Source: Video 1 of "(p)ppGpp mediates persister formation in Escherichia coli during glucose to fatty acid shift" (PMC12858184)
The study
The authors grow Escherichia coli (K-12 strain NCM3722) exponentially on glucose, wash the cells, move them abruptly to a different carbon source together with an antibiotic, and ask how the change of carbon source affects the response to the antibiotic.

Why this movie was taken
It is one of a set of time-lapse movies, one per post-shift carbon source (pyruvate, succinate, malate, fumarate or oleic acid), used to follow cell morphology during ampicillin treatment. Here the shift is from glucose to pyruvate. The cells lie on a 1% agarose pad of M9 minimal medium containing pyruvate and ampicillin, under a coverslip at 37 °C. Ampicillin inhibits synthesis of the peptidoglycan cell wall. Single panel, phase contrast, 100× oil objective; no fluorescent marker is mentioned for this movie. One image every 5 min for 6 h (73 frames). No clock or scale bar is visible in the frames checked.

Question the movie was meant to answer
What happens to the shape, integrity and number of individual cells during ampicillin treatment after the switch from glucose to pyruvate, and when?

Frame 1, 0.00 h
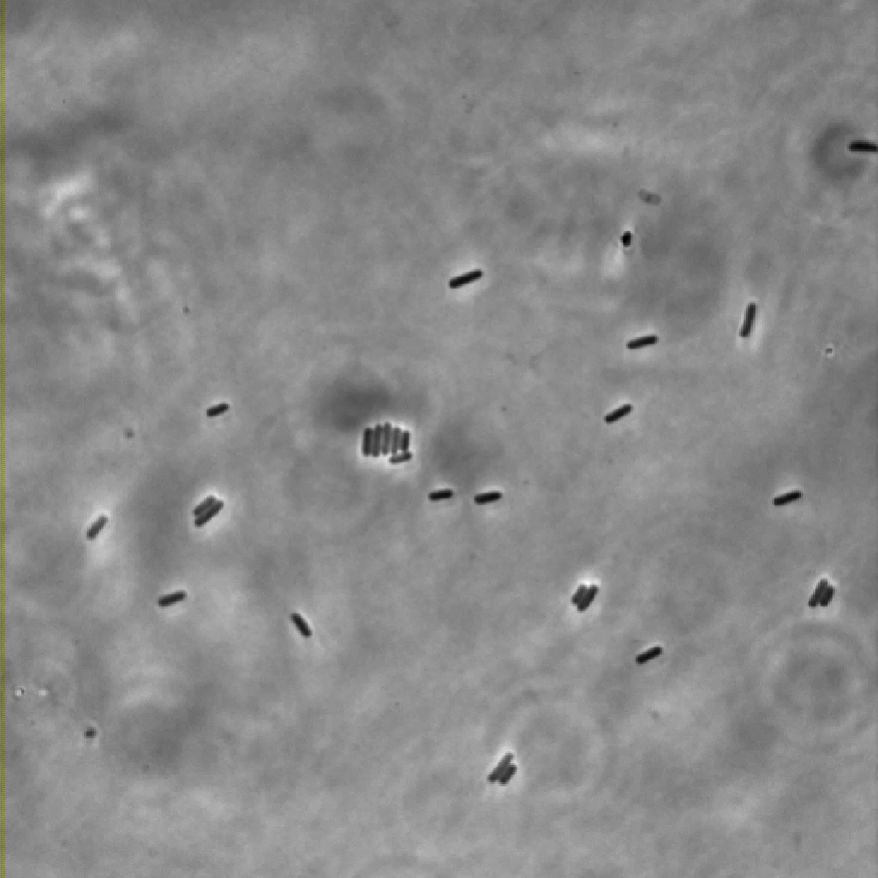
Each *E. coli* cell is a pressurised rod: its peptidoglycan sacculus, lying between the inner and outer membranes, holds in the turgor of a dense cytoplasm. To grow, the cell must cut this mesh and crosslink new strands into it. Ampicillin acylates the penicillin-binding proteins that do the crosslinking, so a growing cell keeps opening its wall without sound repair and, in well-studied cases, bulges and lyses. Killing therefore depends on growth, which the carbon shift disturbs. Glucose-grown cells are set up for glycolysis; on pyruvate they must reverse carbon flow through PEP synthase and gluconeogenesis to make sugar phosphates, including wall precursors. In other work such switches often cause a lag, which can protect against β-lactams. The movie tests whether these cells stall and survive or resume growth and burst.

At the start, nearly all the cells, roughly 25 to 30, look intact: they are short, smooth rods, and their phase-dark bodies indicate retained, dense cytoplasm. None shows a clear bulge or filament. Most lie alone; others sit side by side in small groups, the largest about six cells, probably through settling or adhesion. One pale, rod-like remnant may be a cell that had already lost its contents. A single frame cannot show whether the rods are growing.

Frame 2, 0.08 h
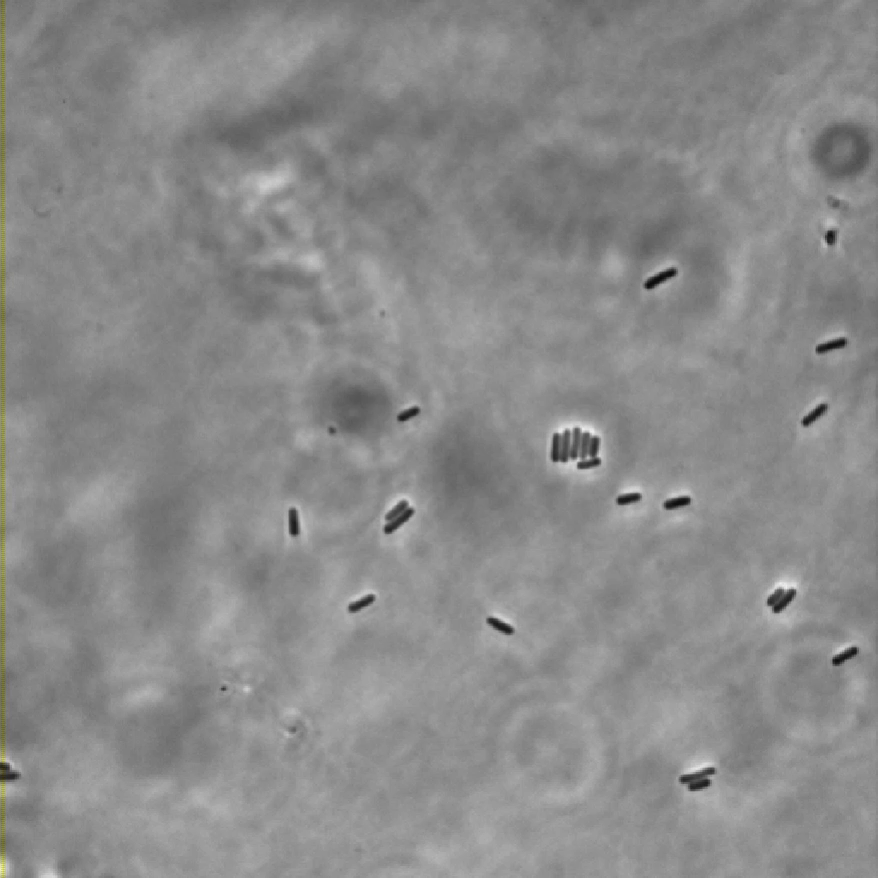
The rods keep their walls and contents through the first five minutes. Every cell that can be matched between the frames is still smooth and phase-dark, with no bulge, new ghost or completed division. Fewer cells are in view only because the field shifted and carried several past its edge, so the drop is not lysis. The six-cell group is intact, and the pale remnant is unchanged.

Lengths look the same within measurement error, but this does not yet show a growth arrest. A cell doubling in about an hour would elongate only about 6% in this time, too little to judge here. Ampicillin may already be acylating penicillin-binding proteins, but wall damage needs time and continued growth to build up.

Two lone rods have swung round and the two rods of a side-by-side pair have turned together, probably passively as the liquid film on the pad settles, so these cells are not yet firmly held.

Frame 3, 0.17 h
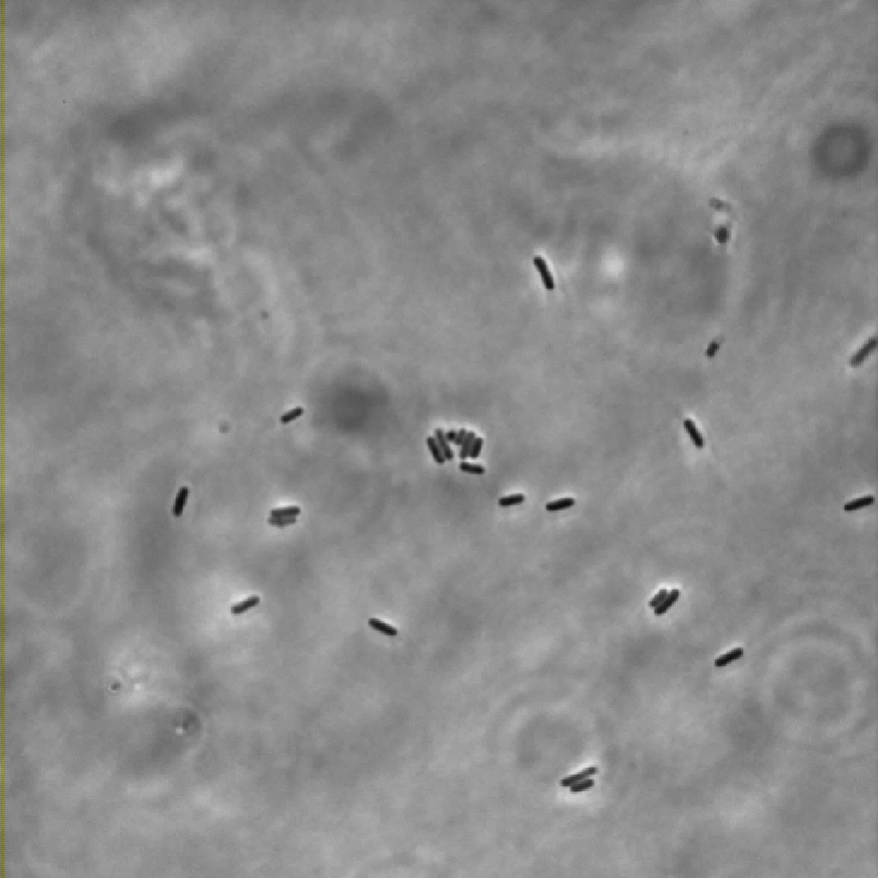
Ampicillin may already be breaking a few walls at ten minutes, while most rods still hold their turgor: cells lying flat remain smooth and phase-dark, with no completed division. They are about 4% longer than at the start, close to the measuring limit, which hints at growth rather than a full post-shift arrest.

Three cells have changed shape. One smooth lone rod has shrunk to little more than half its length and is slightly paler. A rod tipped up on end would also look short, but it should look darker, so early loss of contents fits a little better. In one side-by-side pair, the shorter member has turned uneven and paler, with a midcell bump, while its partner stays smooth. In the six-cell group, one middle member now appears as a dark dot, either upright or collapsed into a bulge.

Several lone rods and that pair have also turned, while their neighbours kept their spacing, and the six-cell group has fanned open. This makes strong adhesion between these cells less likely than loose settling; residual liquid probably moves them. Rods newly seen at one edge entered as the field shifted, not by division.

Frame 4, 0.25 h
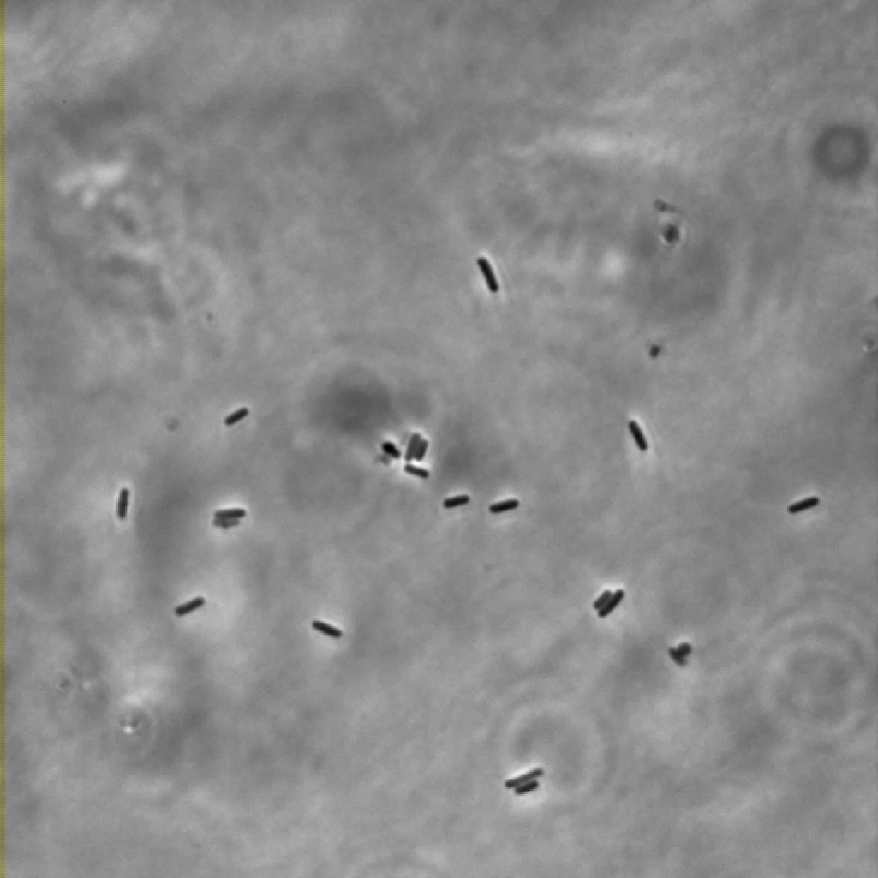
The ampicillin-treated rods are still growing, and the first walls are giving way. Isolated rods that stay smooth are now about 6-7% longer than at the start, with unchanged width, so most cells have not arrested after the shift to pyruvate. Growth keeps opening a wall that ampicillin prevents them from sealing.

A few cells have probably failed. In the loose group, the side that had fanned open is now one short, thick, very dark body with a pale blur beside it and a fainter one nearby, while the neighbouring rods stayed put. That fits one bulged cell that keeps its contents beside cells that have lost theirs; stacking or defocus is less likely. The shortened rod below the pale remnant is smaller and paler again, as expected of a cell losing cytoplasm. One formerly smooth lone rod has become a compact, lobed body, about two thirds of its length and twice its width, most simply an ampicillin bulge.

A dim rod near one edge has vanished without a visible ghost, so it more likely detached than lysed.

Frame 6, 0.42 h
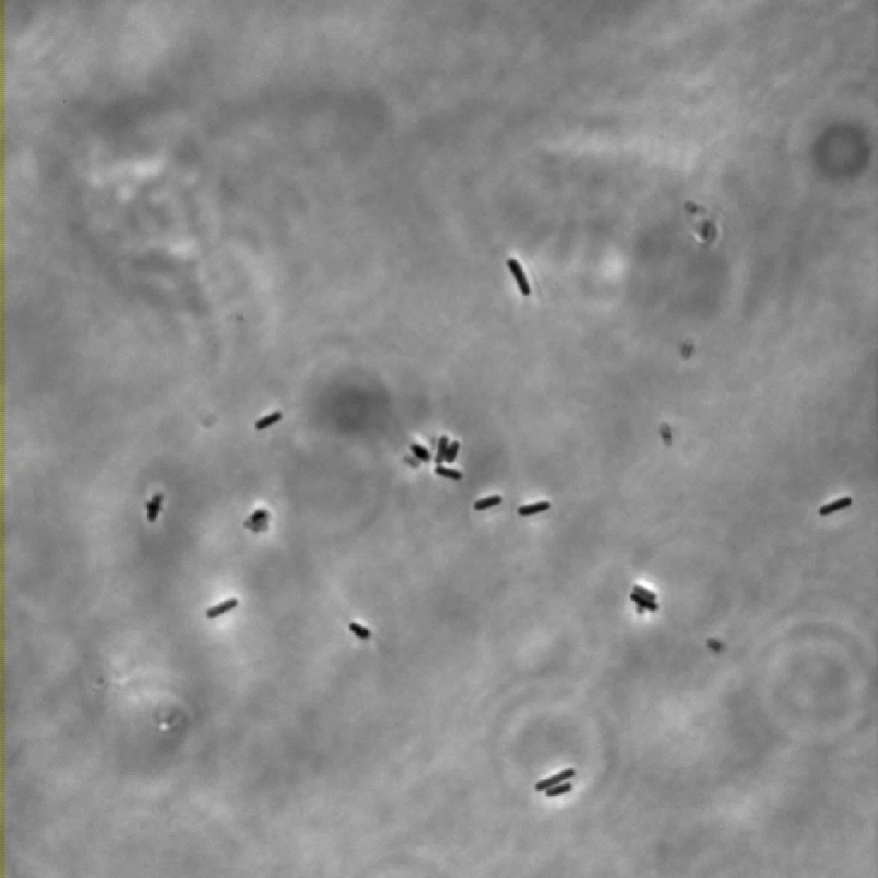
Cell envelopes are failing in individual cells rather than all at once, while the remaining rods grow. Between 0.25 and 0.33 h a smooth, phase-dark lone rod became a short, pale remnant, and it has not recovered. The lobed body and the shortened rod below the pale remnant also became ghosts by 0.33 h. Tilting alone should leave a cell dark, so loss of cytoplasm through a broken envelope fits best.

Other cells are following. One lone rod has gained a mid-body protrusion, another has shortened into a dark, lumpy body, and a side-by-side pair has become compact and partly pale. The longer rod of another pair shows a small bump at midcell. In other work, ampicillin bulges often form near midcell, where blocked crosslinking leaves the division-site wall weak.

Isolated rods that remain smooth are now about 11-23% longer than at the start, without dividing. That is a doubling time of roughly two hours, slow but not arrested. Death at 20-25 minutes therefore comes while cells are still elongating after the shift to pyruvate; the movie cannot say whether pyruvate or reserves from glucose fuel this.

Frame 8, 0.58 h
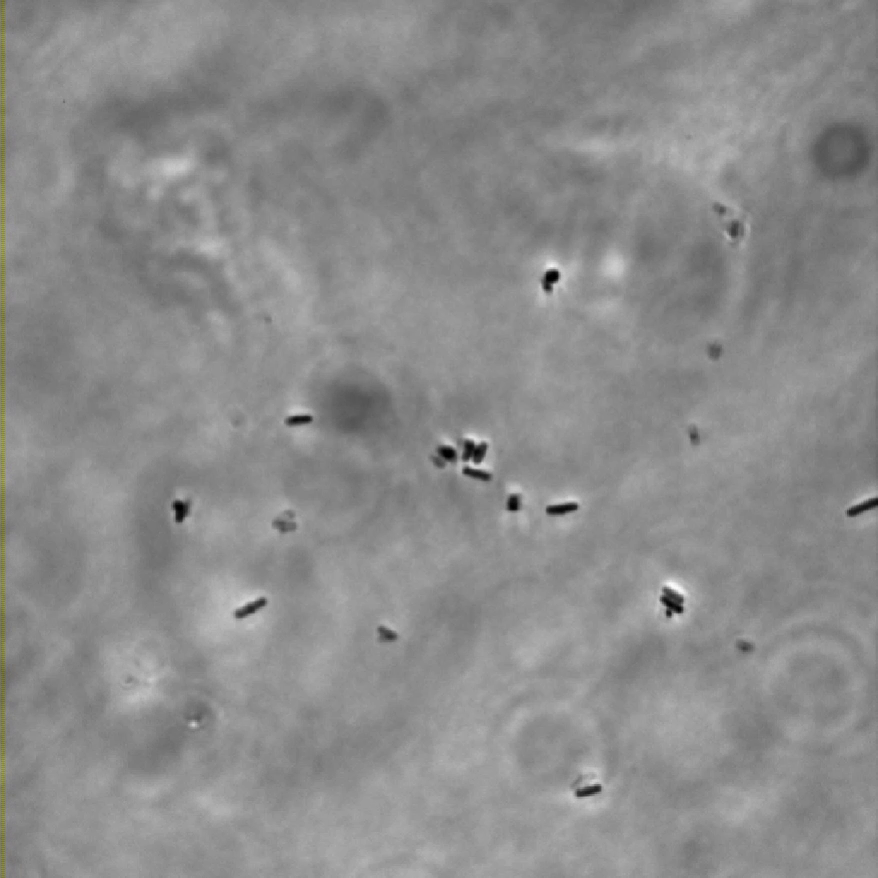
Ampicillin-treated cells are now clearly failing in two steps: the weakened wall gives way and the cell bulges while keeping its contents, then the envelope ruptures. Between 0.50 and 0.58 h, two smooth rods abruptly became short, squat, very dark bodies, one with a round lobe on a narrower stub. The first of these had lengthened by about 16% since the start before its wall failed. In other work, turgor pushes membrane and cytoplasm out through a wall defect as the rod shortens; the thicker body would look darker.

Bulging often precedes death here. The compact, lobed pair paled by 0.50 h and the dark, lumpy cell by 0.58 h, both probably by losing cytoplasm. The longer rod of another pair went from smooth to pale within five minutes, so any bulge stage was brief or absent, yet its neighbour remains intact. Bulges under a related β-lactam form within seconds and typically last only about three minutes (PMC8372035), so many would fall between these images.

The cell with the protrusion is more swollen but still dark. The pair whose longer rod had a midcell bump now carries a distinct small ball there, and another rod shows a slight midcell bump. A few rods remain smooth.

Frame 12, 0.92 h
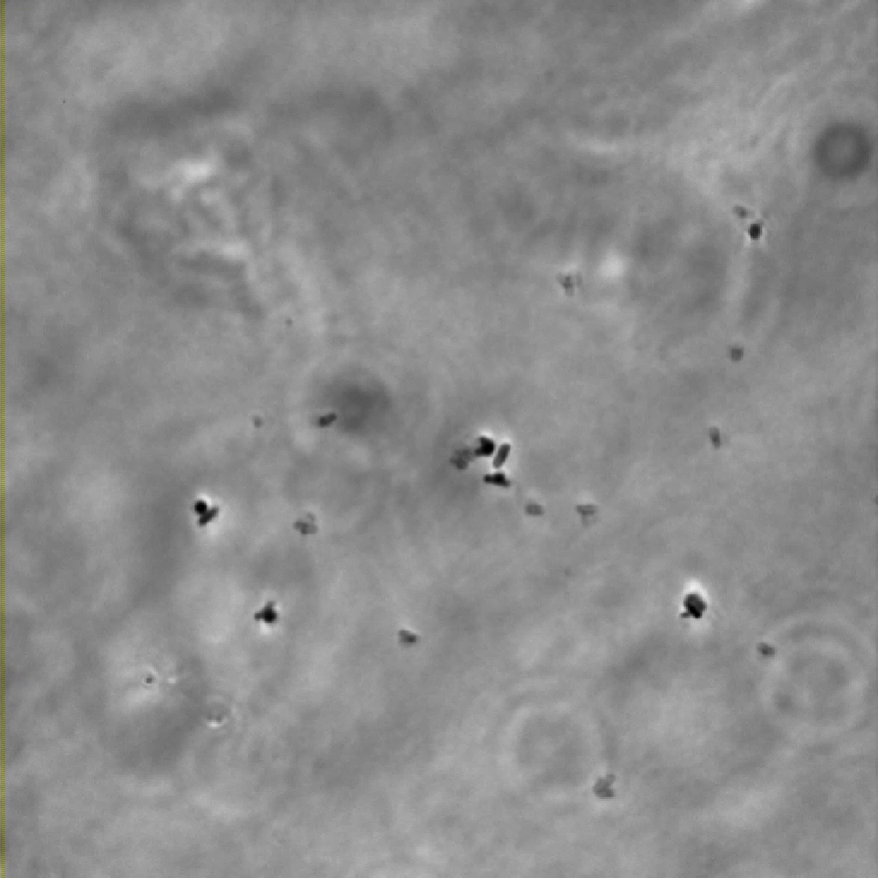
Most of the cells that were still intact have now passed through wall failure. The wall gives way first and the membrane breaks later, so how long a bulge lasts depends on the membrane holding turgor without wall support. One smooth lone rod bulged at midcell by 0.75 h and was a pale ghost by 0.83 h. Another showed a midcell bump at 0.67 h that swelled into a round body with rod stubs, still dark at 0.92 h. The cell with the early protrusion now carries a large dark sphere and has survived about half an hour since bulging. The pair with the small ball has thickened into one compact body, so its two members are hard to separate.

The squat cells seen earlier paled by 0.67–0.75 h, as did the last dark member of the other pair, which had first become squat. So did the dark body in the loose group, as expected of a bulged cell. In that group, one rod bulged by 0.83 h and another by 0.92 h; a third stays rod-shaped.

No division is visible. Continued wall remodelling after the shift probably drives these deaths. The rod at the edge left with field drift, and its fate is unknown.

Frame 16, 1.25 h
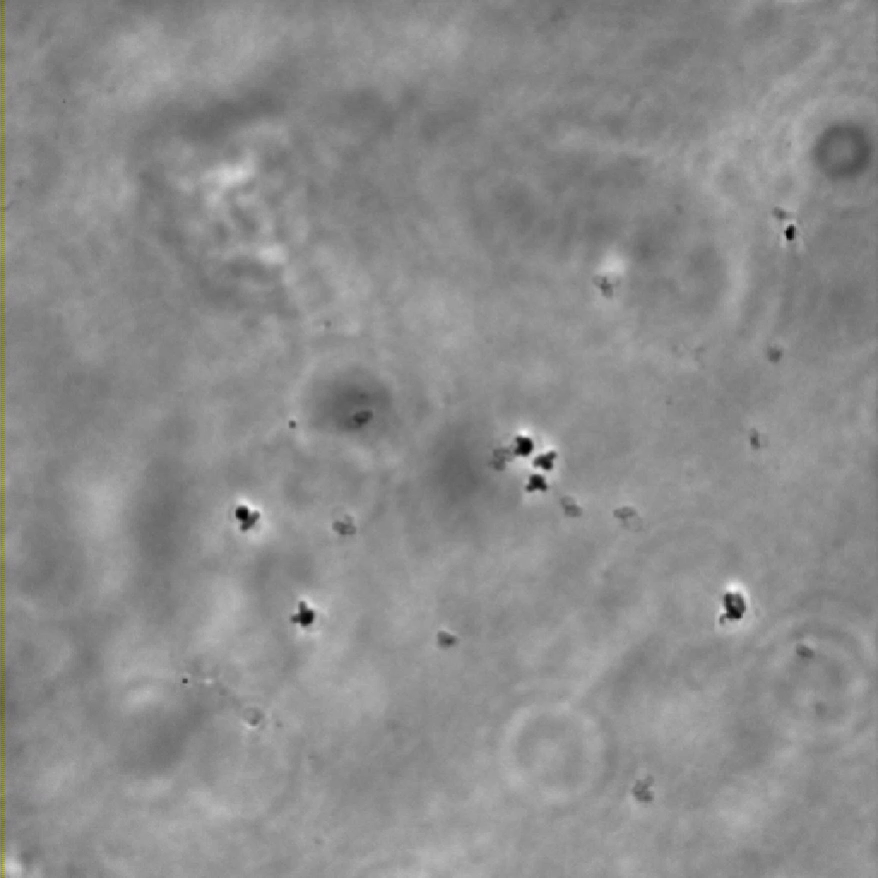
The first step, wall failure, has now reached the last clearly rod-shaped cell in view, while the second step, membrane rupture, has paused. That cell, in the loose group, stayed smooth through 1.00 h, looked slightly uneven and had turned by 1.08 h, and carried a distinct side bulge by 1.17 h. Its turning may reflect its own deformation or pushing by swollen neighbours. Its late bulging suggests slower wall remodelling, perhaps from a longer lag on pyruvate, rather than lasting protection.

No dark cell became a ghost in these 20 minutes. About seven bulged cells remain dark: two lone cells, three in the loose group, and the two merged members of the pair, between which a lighter gap has opened. A small dark body beside the original pale remnant was never clearly a rod, changes with focus, and may be debris. The cell whose protrusion appeared about 50 minutes ago still retains much of its cytoplasm, and a faint arc now borders it, perhaps the first sign of envelope lifting away. In other work, the outer membrane carries load against turgor (PMC10469335); here it may help stabilise these bulges, perhaps as turgor falls. Retained contents do not prove viability. Several older ghosts look fainter, probably from continued loss of residual material, though focus also varies. No division is visible.

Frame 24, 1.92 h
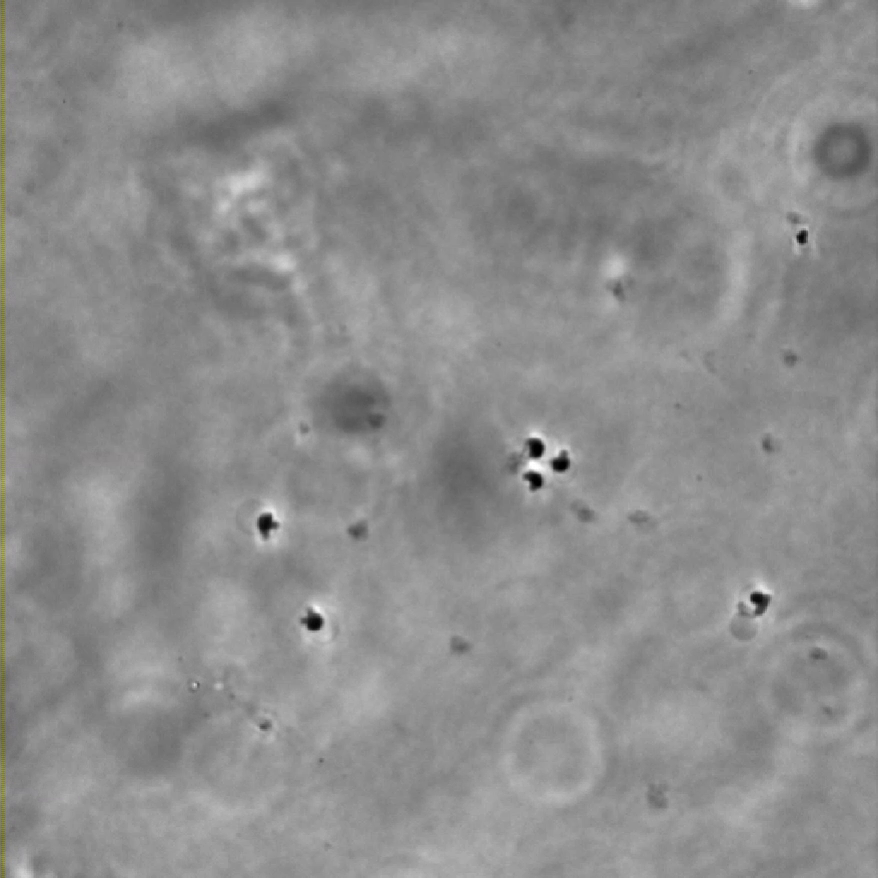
Membrane rupture claims one more late cell, while the rest settle into a rounded, wall-deficient-like state that still holds dense cytoplasm. Between 1.50 and 1.58 h, one of the two merged members of the pair most likely emptied. Its dense, bulged body is replaced within five minutes by a smooth, uniformly grey disc and a grey stub, and the pair's total darkness drops by about a third, while the other member stays dark. The disc persists to 1.92 h, so it is probably the burst cell's envelope with dilute contents still inside. A lobe that emptied from a single cell is an alternative.

The three cells in the loose group stay dark and change gradually from lobed shapes towards compact, rounder bodies with short stubs, as expected when more cytoplasm moves into the bulge and the sacculus no longer sets the shape.

A thin rim now borders each of the two lone bulged cells, clear on both by about 1.50 h. It encloses a clear space rather than a grey one, so it differs from the disc. Probably the outer membrane has lifted away and the periplasm has swollen, while the inner membrane still encloses the cytoplasm.

No cell regrows or divides, and viability is unknown.

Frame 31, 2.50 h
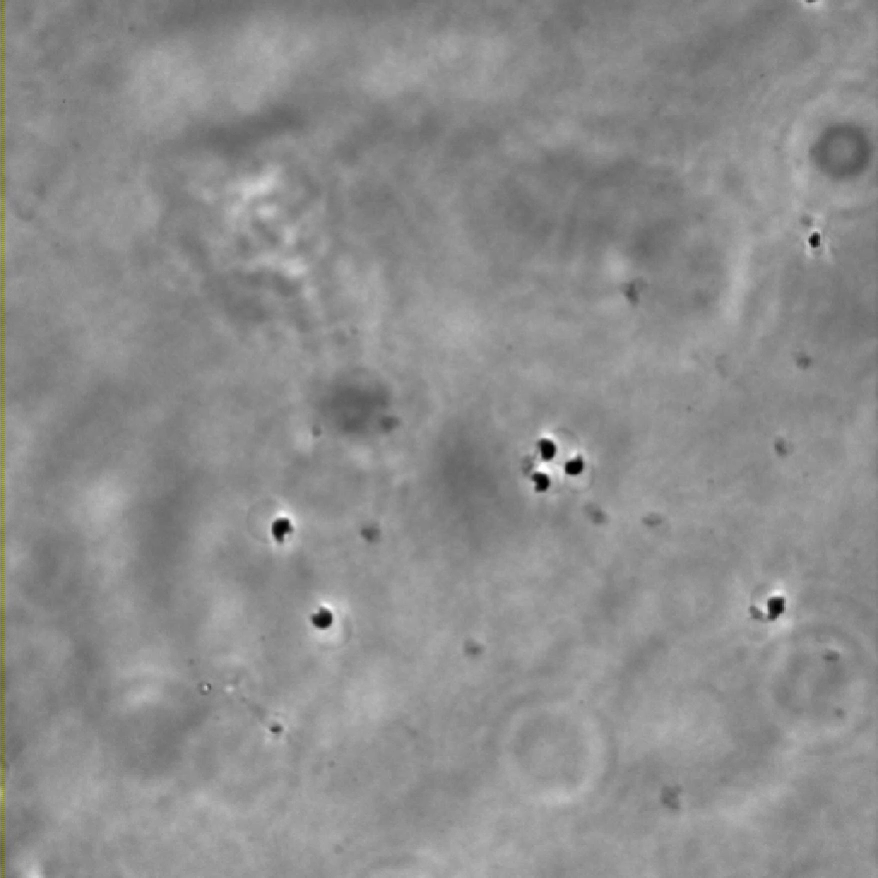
The surviving cells seem to be separating into two compartments: dense cytoplasm, probably still held by the inner membrane, and a thin, dilute envelope lifted away from it. All six bulged cells stay dark, so no further dense body has ruptured in these 35 minutes. The two lone bulged cells lose most of their stubs and round up, and their rims become easier to follow, about twice as wide as the dense bodies by 2.50 h. Similar rims appear around the loose group by about 2.33 h and are clearer at 2.50 h. This gradual spread fits outer membrane lifting as the periplasm swells, although thin membrane blebs would look similar.

The emptied member of the pair loses what it had left. Its grey disc fades sharply between 2.00 and 2.08 h and is almost gone by 2.50 h, leaving a grey stub, so the residual contents probably leaked out. Its partner keeps its cytoplasm, draws in from an arc-shaped body into a compact one, and gains a thin rim of its own.

There is still no regrowth or division, and retained cytoplasm does not establish viability.

